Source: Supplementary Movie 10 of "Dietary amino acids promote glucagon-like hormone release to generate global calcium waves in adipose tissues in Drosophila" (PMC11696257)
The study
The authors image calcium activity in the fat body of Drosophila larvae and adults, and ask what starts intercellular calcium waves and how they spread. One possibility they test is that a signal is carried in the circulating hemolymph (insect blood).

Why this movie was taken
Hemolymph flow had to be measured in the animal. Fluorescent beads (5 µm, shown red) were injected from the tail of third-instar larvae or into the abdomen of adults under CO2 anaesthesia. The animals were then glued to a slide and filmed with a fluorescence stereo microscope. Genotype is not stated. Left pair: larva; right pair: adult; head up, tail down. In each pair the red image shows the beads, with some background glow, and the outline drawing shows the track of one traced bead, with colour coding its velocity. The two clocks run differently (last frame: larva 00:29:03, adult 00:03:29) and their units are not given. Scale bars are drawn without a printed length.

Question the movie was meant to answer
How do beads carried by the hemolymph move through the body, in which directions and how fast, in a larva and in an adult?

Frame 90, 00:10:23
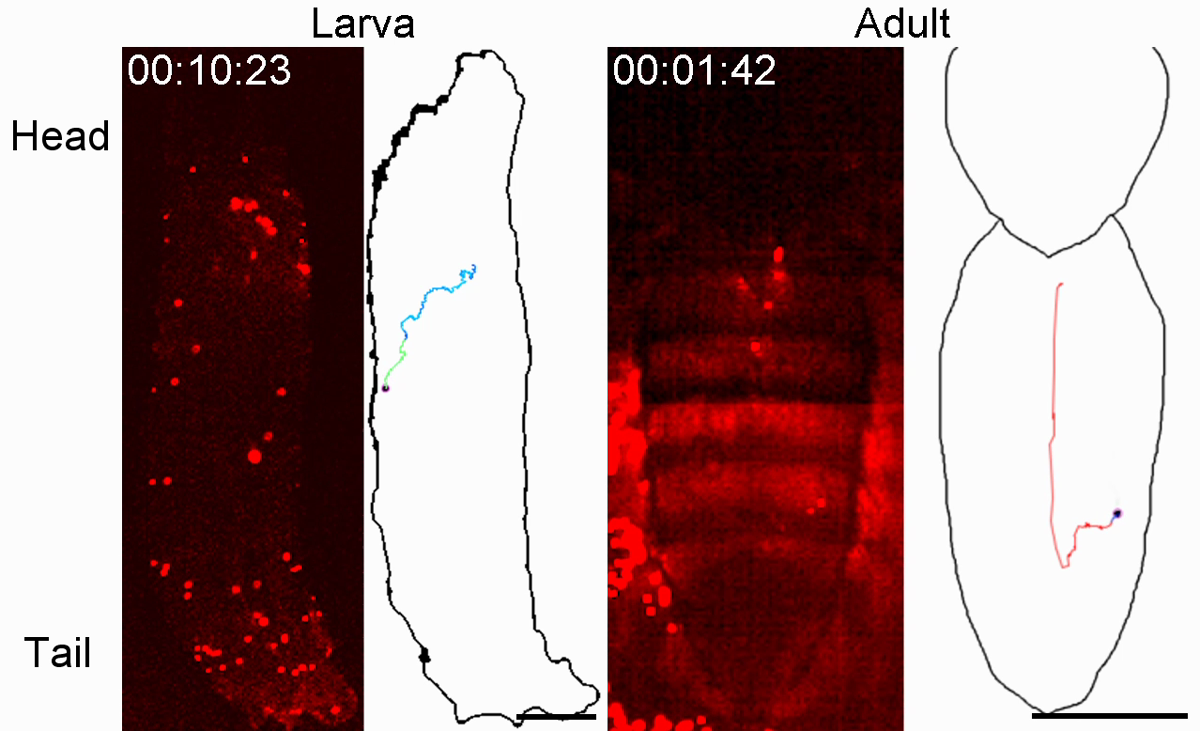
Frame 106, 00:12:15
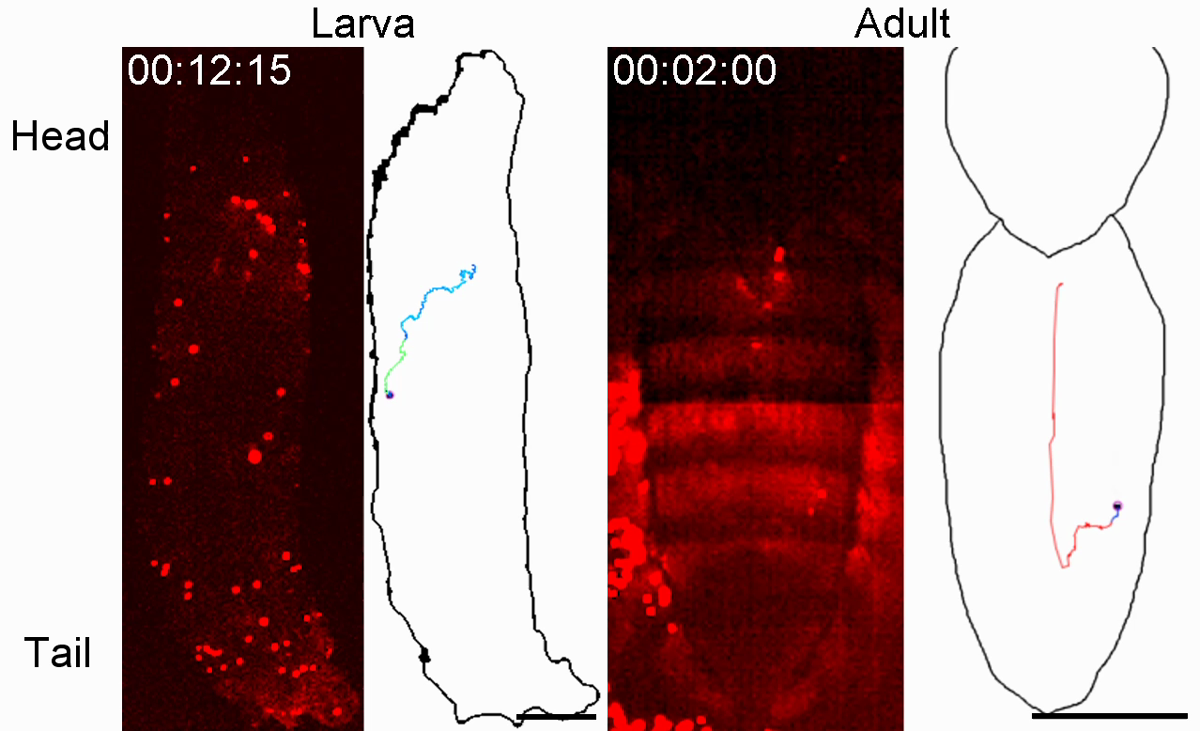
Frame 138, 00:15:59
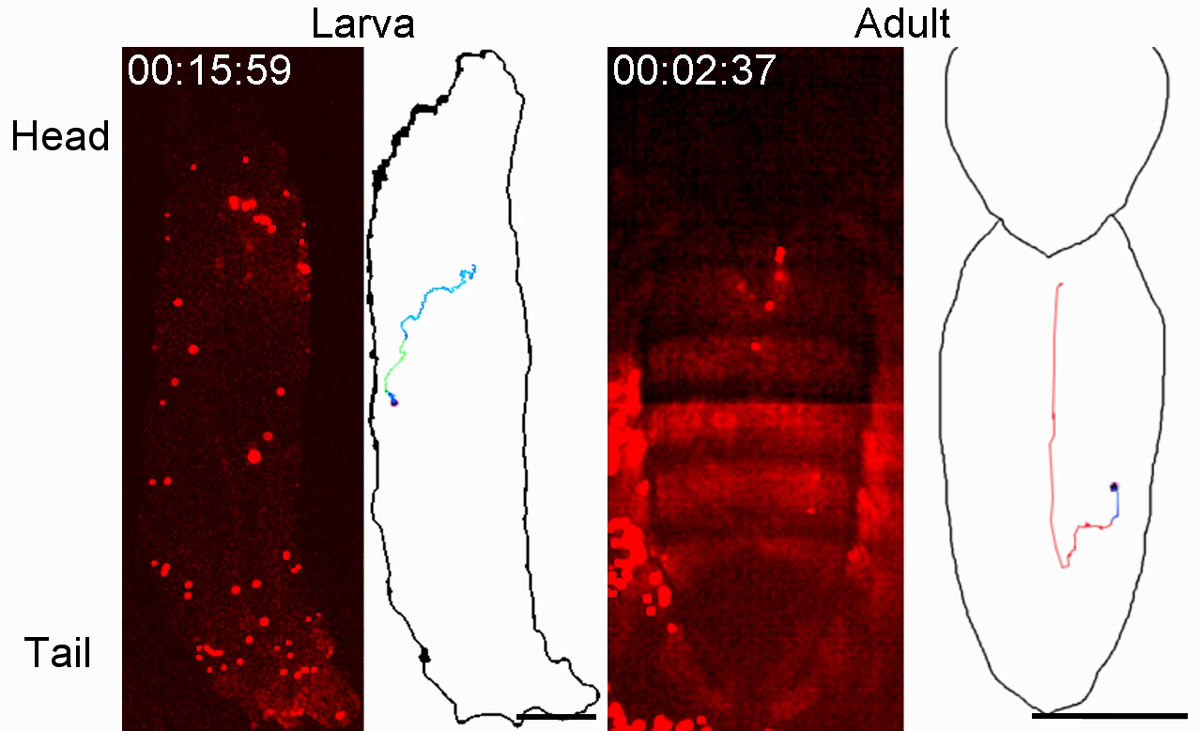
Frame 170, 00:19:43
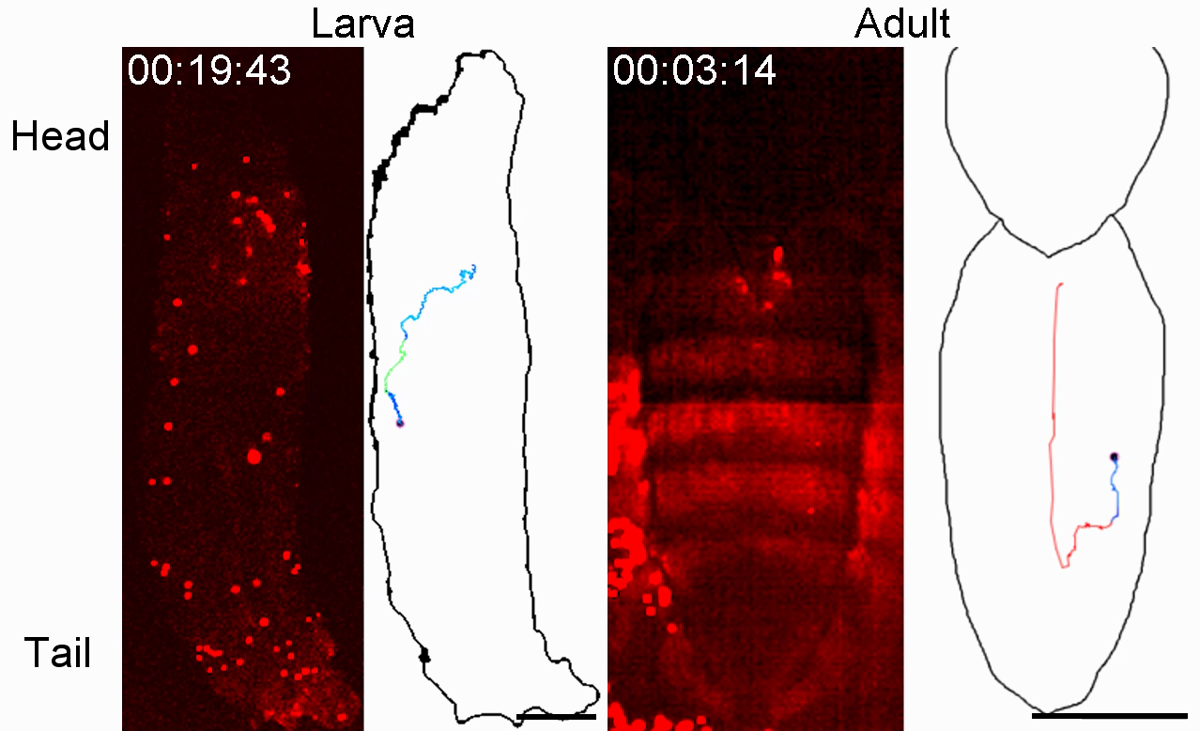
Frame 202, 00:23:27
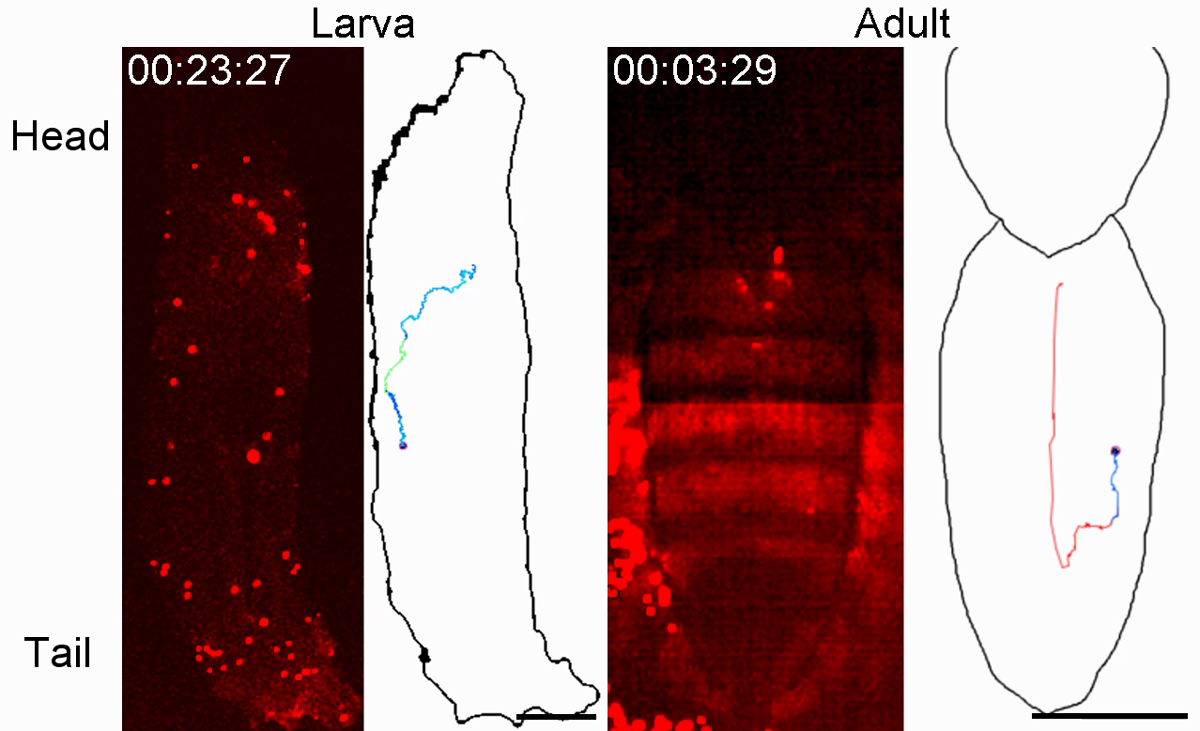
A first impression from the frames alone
Two beads far apart in time use one narrow headward channel, so the larval fast stream is a fixed conduit. Seen: the untraced bead in mid-run at frame 79 sits almost exactly on the line the traced bead follows before frame 250. The speeds are also comparable, about half of body length in 35-42 clock units. The traced bead's whole path makes nearly a closed loop: slow tailward along one flank, inward, fast headward, then sideways toward its start. Known: larval hearts pump mainly headward and take in hemolymph through posterior ostia. Inferred: this is dorsal-vessel transport, with the larva probably rolled so the vessel looks off-centre. One particle showing both limbs is stronger evidence for circulation than separate beads moving in opposite directions.

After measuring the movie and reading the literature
Two beads ride the larval heart tube headward
In one fly larva, both of the two beads seen shooting toward the head, about 20 seconds apart, took the same narrow midline path between the main breathing tubes, as expected for the known dorsal heart tube, which is what the source paper itself says carries this fast flow.

Fly larvae have a heart tube under the dorsal midline that takes in hemolymph posteriorly and pumps it to the head; the fluid then drifts back through the open body cavity. The question was whether two beads in this movie reveal that tube as one fixed channel. The decisive tests, a labelled heart and beads tracked with the heart stopped, cannot be run here, so the answer rests on position, motion and the source paper.

Two fast headward runs were found in this one larva, and both use the same line: an untraced bead in frames 74-80 and the traced bead in frames 244-249, about 20 s apart. A whole-width scan found no third. After drift correction the paths differ by 1-6 px in a body about 150 px wide. A random lane would come this close about 8% of the time, so the overlap alone is modest evidence.

The first reading needs changing in places. Averaged over the runs the speeds are alike, but over the same stretch they differ about 1.7-fold. The line is not opposite a slow flank: it lies between two bright lines that I read as the dorsal tracheal trunks, and one slow tailward bead is present on each side. The larva need not be strongly rolled. The last sideways part of the loop is only drawn, and could not be checked in the red image.

I added one test. Four stationary beads beside the lane share a rhythm in frames 105-240 that, if aliased, is about 5.6-6.0 Hz, near the paper's 5.4 beats per second. This is suggestive only: the alias is ambiguous, earlier frames do not show a consistent peak, two other near-midline beads lack it, and weak peaks near it occur at left-flank beads.

Transport in the dorsal vessel remains much the best explanation. A midline stream outside the tube is unlikely but not excluded. Entry through ostia and one step per beat are untested.

None of this is new in substance. The paper places the fast flow in the heart tube, draws the circuit, plots this same bead and pools 13 fast beads. PMC11925464 describes the same route, package-like flow, an aortic velocity of about 5 mm/s, and particles tracked in GFP-labelled hearts, which is close to the proposed follow-up. What is left is a two-bead overlay. Users should also note that the movie's scale bar has no length and fills a very different share of its panel from the bar in Fig. 4D.

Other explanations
1. Body-cavity stream along the midline, outside the tube, driven by the heart or gut (about 0.04). For: no labelled lumen; 1-6 px offset and lane overlap of modest significance. Against: abrupt capture and reversal, speed far above the return flow.
2. Flow from body-wall contraction or injection (about 0.01). Against: stationary beads stay within about 1 px during both runs apart from one frame where two beads merge; runs are single and late.
3. Splice or false linking of different beads (about 0.01). Against: both beads followed in red frame by frame, frame differences flat. Possible only at the traced bead's last drawn vertices.
4. Gut lumen (under 0.01). Against: speed and straight path.

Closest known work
Nearest: PMC11696257 (source, opened): same movie, same bead, same conclusion. Left as new: only the two-bead overlay, the right-flank bead and a tentative lane rhythm.
PMC11925464 (opened): Drosophila valve study. Entry by ostia, anterior pumping, return through the body cavity, dye in discrete packages, aortic velocity about 5.2 ± 1.5 mm/s, injected particles tracked in GFP-labelled hearts. Differs in focusing on the valve and in measuring aortic velocity by dye in prepupae.
PMC5027632 (opened): mosquito larvae, solely headward flow, posterior entry. Different species.
PMC13156796 (opened): larval heart scheme, valve development.
PMC2944847, PMC6121077 (abstracts only): adult mosquito flow.

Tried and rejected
Third fast run: none in the whole-width scan. Drift as the cause of overlap: correcting it reduces the offset, to 1-6 px. 'Opposite flank': rejected. 'Comparable speeds': my first rejection was too strong; whole-run averages agree, same-stretch and peak speeds do not. Splice: none. Heart rhythm across the whole recording: not found; present only in the later frames at some lane beads. Absolute speed: not attempted, scale unverified.

